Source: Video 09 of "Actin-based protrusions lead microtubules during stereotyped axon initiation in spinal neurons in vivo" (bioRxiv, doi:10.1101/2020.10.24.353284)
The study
The authors label single cells in the spinal cord of living zebrafish embryos, imaged from 16 hours post fertilisation, and film newly born neurons as they form an axon directly from the cell body. They follow the cytoskeleton and organelles, and test external cues.

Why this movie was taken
It is a close look at growing microtubules in one neuron around axon initiation. No drug treatment or mutation is mentioned for it. The neuron expresses EB3-GFP (green), which binds the plus-ends (tips) of growing microtubules. Confocal maximum projections, dorsal view. Four fields show the same neuron at different stages: -30 min (top left), 0 min (bottom left), 30 min (top right), 60 min (bottom right). 0 min is axon initiation, the first time point with a persistent protrusion that later becomes the axon. Within each field, frames are 5 s apart; the printed times are stage labels, not a running clock. Arrows mark the axon tip (none at -30 min). A white line outlines the cell in the first frame. Scale not given.

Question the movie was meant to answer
Where are growing microtubule plus-ends in the neuron, and where do they travel, at each of the four stages?

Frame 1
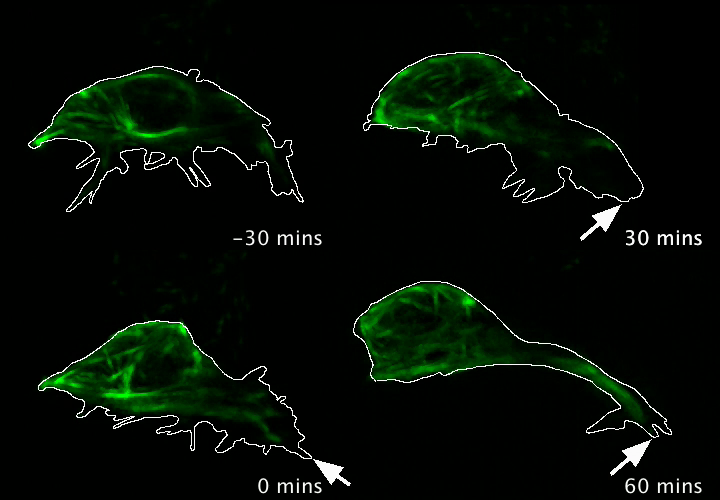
This is a newly born spinal neuron converting a cell body fringed with short protrusions into a cell with one axon, and its microtubules must be built into that process to support it and carry cargo. Tubulin adds mainly at plus-ends, where EB3 binds the freshly assembled, GTP-like lattice and falls off as it matures, so EB3-GFP normally reports growing tips as moving comets. The 5 s series tests where those tips grow and which way they head at each stage.

Thirty minutes before initiation, EB3 streaks fan out from a focus beside a dark oval, probably the nucleus, suggesting a microtubule-organizing centre there. EB3 is also concentrated at the pointed end opposite the future axon, while most of the fine protrusions hold little. At initiation, streaks run along the base of the cell into the side forming the axon, yet the opposite point remains rich in EB3. By 30 min the broad axonal protrusion contains only sparse signal, and by 60 min EB3 lines a slender axon almost to its branched tip.

Growth direction cannot be read from one frame, and the long continuous streaks may include EB3 along microtubule lattices or overlapping comets in the projection.

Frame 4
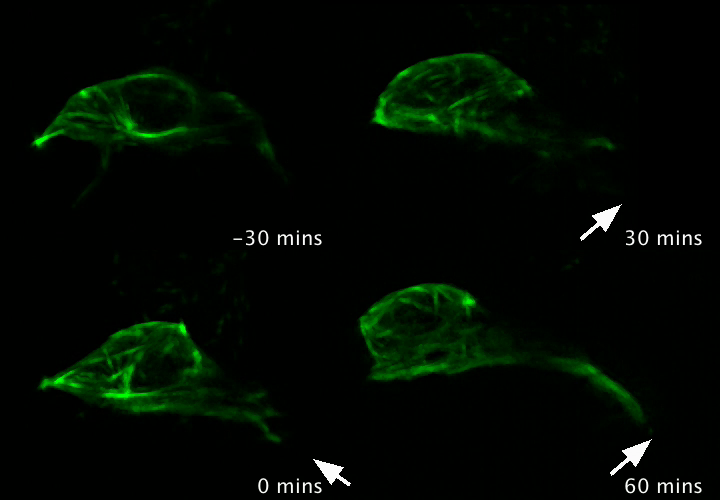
The neuron cannot yet be judged for microtubule movement: the first image of each stage is still being held while the cell outline is removed, so unchanged streaks say nothing about how stable the arrays are. EB3 is no brighter than before. Growth direction therefore remains open.

Without the outline, it is easier to see where microtubules reach. At -30 min, EB3 threads enter two of the longer protrusions, one beneath the cell body and one at the far end, so microtubules are probably exploring several processes before one becomes the axon. At initiation, EB3 strands splay toward the axon tip but stop short of it. At 30 min a short streak lies ahead of the main array, with little signal near the tip. By 60 min the axon holds a compact EB3-rich bundle, with only a faint spot ahead of it in the otherwise nearly empty terminal branches. Those outermost regions are probably supported mainly by actin, which is not labelled here.

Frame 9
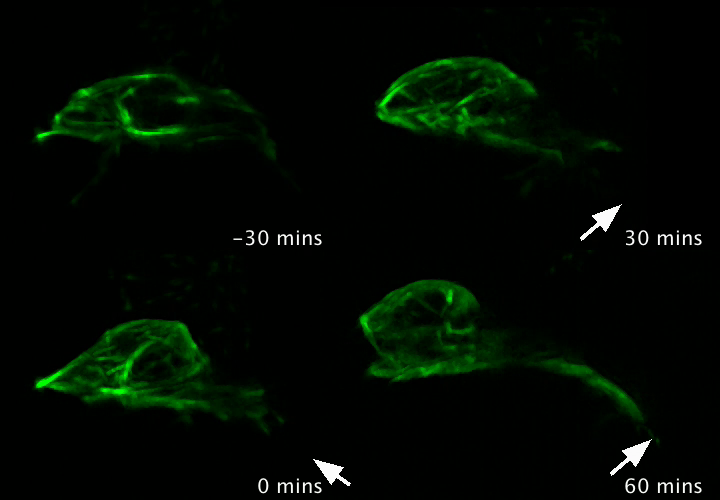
The neuron's microtubules are turning over within seconds, while the sites they radiate from stay put. At initiation, a streak rising from the bright focus at the base of the cell body lengthens over successive frames and bends around the dark, probably nuclear, oval. This suggests plus-ends growing away from a stable organizing site, although the focus is not labelled as a centrosome. Meanwhile, EB3 fades from the lower fork near the forming axon's end, so some plus-ends there probably stopped growing or began shrinking.

At -30 min, the fan beside the nucleus gives way to a curved strand around its edge, with the focus still in place. At 30 min, a distinct strand now reaches into the axonal protrusion. Its front jumps about a sixth of the cell-body length in 5 s, too fast for one tip in a cell body of ordinary size, since comets in zebrafish sensory axons average about 4-9 µm/min (PMC5397401). New ends or a strand coming into focus probably contribute.

At 60 min, the axonal bundle persists and small EB3 spots appear ahead of it, reaching the axon tip. This fits growing ends leaving the bundle, though successive spots cannot be linked with certainty.

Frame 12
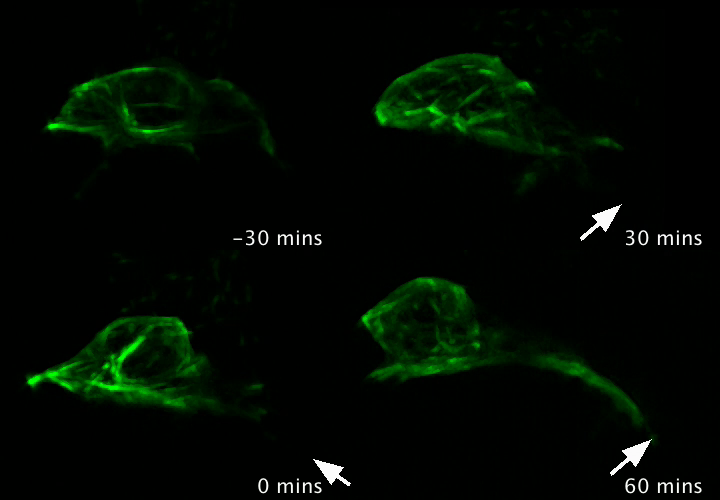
The neuron keeps reorganizing its microtubules within seconds while still supplying several processes besides the axon. At initiation, the strand beside the probable nucleus brightens and straightens rather than lengthening much further. A single comet should move on, so this is more likely a bundle carrying successive plus-ends or some EB3 along the lattice, which weakens it as evidence for outward growth. Bright spots appear beside it and persist, perhaps tips seen end-on or new organizing sites. The EB3-rich point opposite the axon pushes slightly outward, while the forming axon's share of EB3 roughly halves, so microtubule entry there is not yet steady.

At -30 min, the long lower protrusion loses EB3 as a short neighbour gains it, consistent with transient exploration, and the opposite point draws back toward the focus. At 30 min, EB3 builds up in a side process beneath the axonal protrusion, whose leading streak persists.

At 60 min, EB3 spots lie at the axon tip and briefly just beyond it, so growing ends keep arriving there. The steady axonal bundle reports sustained growth by many ends or lattice-bound EB3, not necessarily stable microtubules. On the side opposite the axon, basal EB3 strands begin to stand out as a short point as the cell body narrows above them.

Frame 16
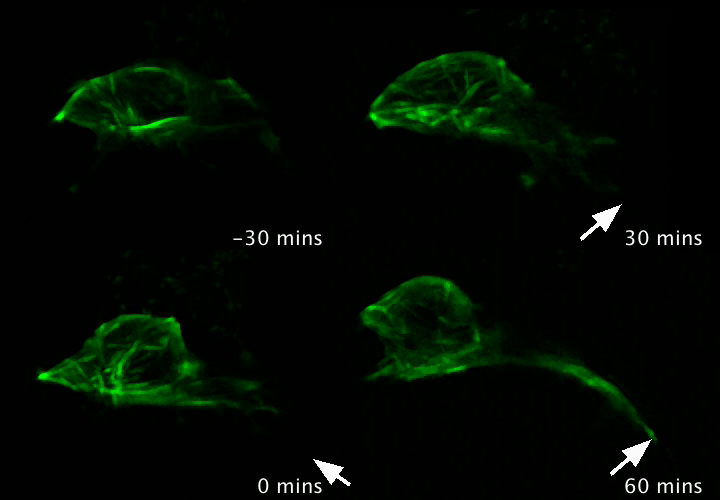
The neuron's growing microtubules now reach farther into the axon, while EB3 drops in competing processes. At initiation, two EB3 strands extend along the forming axon and the lower one lengthens toward its tip. Plus-ends probably grew outward, although no single comet can be followed. The opposite point pulls back, reversing its slight advance. Beside the probable nucleus, the thick strand breaks up into finer streaks splaying from the same basal focus, which fits a dynamic bundle fed from a lasting organizing region.

At 60 min, the EB3 ahead of the axonal bundle becomes several times brighter and joins it in one strand reaching the tip. Growing ends that had arrived as separate spots now fill the axon's end.

At -30 min, the long lower protrusion keeps only a distal spot and the far-end process dims, so microtubule entry there was transient, and the opposite point keeps retracting. At 30 min, the side process also shrinks to a spot and the leading axonal streak fades, but a new thin strand reaches almost to the axon tip. Delivery into the broad protrusion is therefore intermittent and switches between paths.

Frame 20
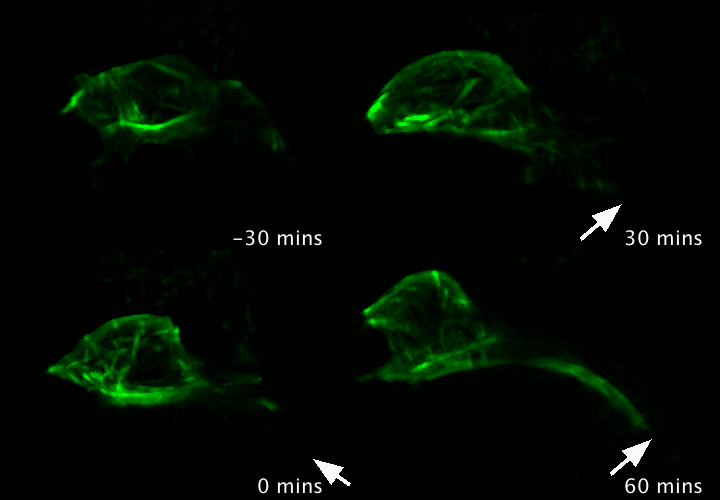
The neuron is now sending growing plus-ends into the outer parts of the axon in short-lived groups, and the axon's EB3-filled end is not advancing steadily. At 60 min, that end first holds its position, then pulls back from the arrow and turns blunt while the shaft bundle persists. This could be shaft retraction or loss of tip microtubules; without a membrane label they cannot be separated. Faint EB3 spots just beyond the vacated tip would favour loss of tip microtubules, if they lie in a terminal branch of this axon. EB3 strands at the cell base lengthen toward the axon, but the neck stays dim, so shaft plus-ends may arise partly from local microtubules. Others extend the basal point on the opposite side, so growth from the base is not only axonal.

At initiation, the lower axonal strand thins and leaves a bright distal patch, consistent with plus-ends travelling outward, while the opposite point retracts further. At 30 min, small EB3 spots appear near the axon tip as the upper leading streak disappears. At -30 min, the process on the future axon side regains EB3 while the lower protrusion loses its distal spot, so entry there is recurrent rather than a single failed attempt.

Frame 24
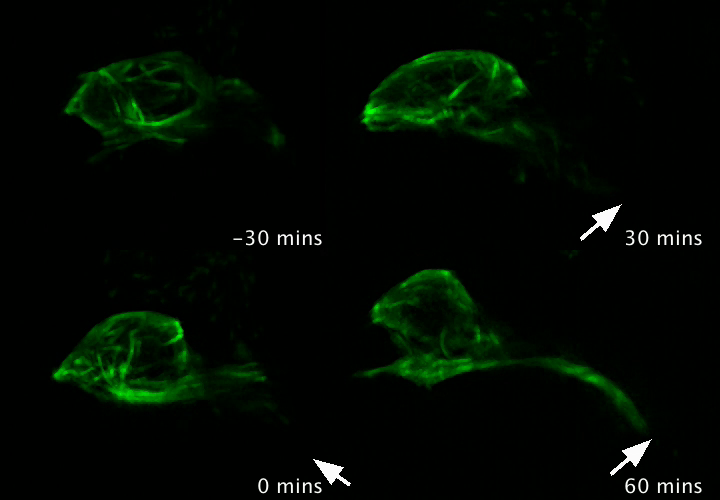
The neuron is sending growing plus-ends both into the axon and away from it, so its array is not yet directed solely toward the axon. At 30 min, basal streaks lengthen toward the point opposite the axon and converge there, which fits growth from a mid-base cluster that also anchors a persistent oblique strand. That cluster is probably an organizing site. On the axon side, a short streak appears in the neck and vanishes within a frame or two, while the spots near the tip fade, so delivery there remains brief.

At initiation, the distal patch disappears as several parallel strands fill the axon base, suggesting renewed entry after the first group stopped growing or left focus. At -30 min, a new strand rises from the focus across the cell body, another runs into the lower protrusion, and EB3 again gathers at the far-end process.

At 60 min, a thin EB3 strand now links the cell base to the shaft through the neck, though the neck is still only about a third as bright as the shaft. Supply from the cell body is therefore possible, but a local source is not excluded. EB3 also keeps filling the basal point on the opposite side. The axon end no longer retracts visibly.

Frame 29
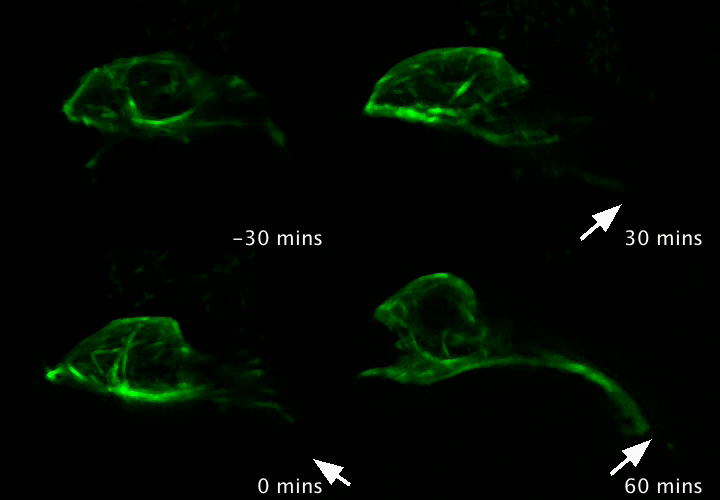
The neuron is extending plus-ends toward the axon tip at both early axonal stages, though still in sparse, separate groups. At 30 min, the strand leaving the cell base lengthens into the axonal protrusion, then sharpens without going much farther. Several short EB3 spots first light up in fine side branches, then weaken as a faint strand approaches the tip beyond a dim gap. This fits ends probing several branches, but the gap leaves open whether the distal microtubules come from the cell body or arise locally. EB3 also condenses along the base toward the opposite point, so growth is still not exclusively axonal.

At initiation, the lower axonal strand reaches closer to the tip as the upper ones break up. The opposite point pushes out again, so its earlier withdrawal was reversible.

At -30 min, the fan collapses, leaving EB3 curved around the probable nucleus, while the lower protrusion and far-end process both regain signal. No single process has yet won.

At 60 min, the axonal bundle keeps a blunt, slightly splayed end without clear advance, but flickering EB3 spots lie beyond it, in line with the axon. Growing ends probably occupy a fine terminal branch there, although a neighbouring labelled process is possible.

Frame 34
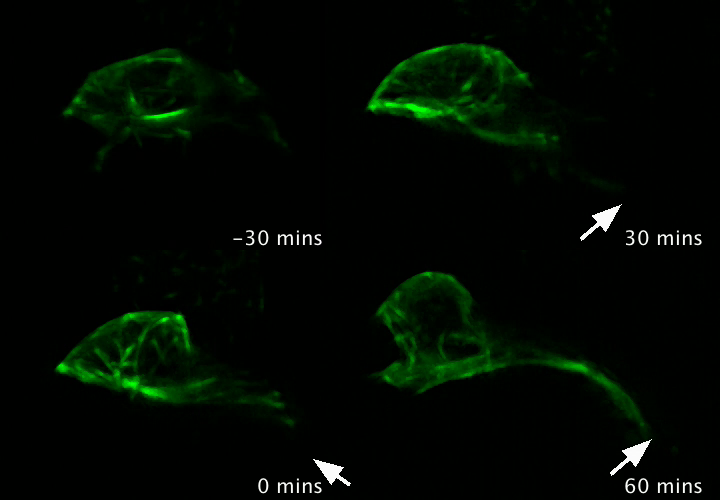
The neuron still radiates microtubules from a focus at the cell base when the axon initiates, and from there they supply both cell body and axon. At initiation, the thick strand beside the probable nucleus breaks into a star of finer streaks meeting at that focus, and one now arches to the upper corner on the axon side, where EB3 brightens. This fits renewed outward growth from a lasting organizing region. Axonal strands fill in and end in two bright distal patches, but short of the arrow. The opposite point moves back, mostly because the whole cell body shifts the same way.

At 30 min, the strand near the tip brightens, then dims without disappearing, so microtubules hold the distal axon for at least 25 s while the proximal strand still stops short of them. The oblique cell-body strand shortens to a stub after standing for about two minutes.

At -30 min, EB3 around the probable nucleus reduces to a basal bar beside the focus; the far-end process dims as short processes below gain signal.

At 60 min, the axonal bundle persists, but its blunt end tapers and its base separates into strands, showing that it contains several microtubule tracks. The EB3-filled basal point opposite the axon draws back.

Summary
A newborn neuron must extend microtubules into one process that becomes its axon. EB3-GFP reports recent plus-end growth, although strong continuous streaks may also include lattice binding or overlapping comets. The first image of each stage is held, so the moving series covers about 140 s. At -30 min, streaks radiate from a basal focus beside the probable nucleus, and EB3 enters several processes on both sides of the cell only transiently. At 0 min, the focus still feeds strands into the cell body. Parallel strands fill the axon base and repeatedly approach the tip, but remain short of the arrow. At 30 min, the broad axonal protrusion receives strands and spots that come and go, with two spells of thin signal near the tip, while EB3 remains rich along the base and at the point opposite the axon. By 60 min, an EB3-rich bundle persists in the slender axon, spots and strands reach its tip intermittently, and a thinner strand links it to the cell base. EB3 density in the axon-side process, relative to the cell body in the opening image, is about a third at -30 min, a quarter at 0 min, a fifth at 30 min and three quarters at 60 min. The lasting change, from sparsely entered processes to one filled axon, thus comes after 30 min, well after the axon forms.

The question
The movie answers location well but direction only partly. Most plus-end signal stays in the cell body, around the probable nucleus, at the basal focus (-30 and 0 min) and toward the point opposite the axon. Few plus-ends enter the basal fringe and processes at -30 min, or the new axon at 0 and 30 min. At 60 min they fill the axon and reach its tip, first as separate spots about 5-30 s into the series and most strongly at about 50 s, before the EB3-filled end retreats. Fainter spots later lie beyond that end, perhaps in a terminal branch. Lengthening strands at 0 and 30 min and the tip spots at 60 min fit outward growth; some strands grow the other way, toward the opposite point at 30 min and into a basal point at 60 min. No comet could be followed continuously, and one strand front at 30 min advanced too fast for a single growing tip. Other zebrafish sensory axons have about 95% outward comets (PMC5397401), but polarity here, especially within the 60 min bundle, remains unproven.

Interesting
1. The basal focus is conspicuous at -30 and 0 min, but at 60 min no single focus stands out and a basal bundle leads into the axon. Organization may shift from a centrosome to dispersed sites, as described when newborn neurons mature (PMC4947180). In another neuron of this study the labelled centrosome stays in the cell body, away from the new axon. Confidence is low to moderate, because projection could hide a focus. Co-imaging a centrosome marker and γ-tubulin, then ablating the centrosome, would test this.

2. The EB3-rich point opposite the axon is labile. At -30 min its distance from the focus shrinks by about a third in 75 s, far more than the cell body shifts; at 0 min it advances and withdraws by smaller amounts, partly with the whole cell. At 60 min an EB3-filled basal point lengthens on the same side as the cell body narrows above it, then draws back. These may be weak attachments or trailing processes where microtubules are captured. A membrane marker and local microtubule disruption would separate these.

3. The 60 min axonal bundle stays bright while its distal signal reaches the tip and retreats. Because EB3 marks growing ends, this means sustained growth by many ends or lattice binding; a stabilized shaft is only one possibility. Photoconverted tubulin would measure turnover, and faster imaging at low EB3 expression, with kymographs, would distinguish comets from lattice binding.

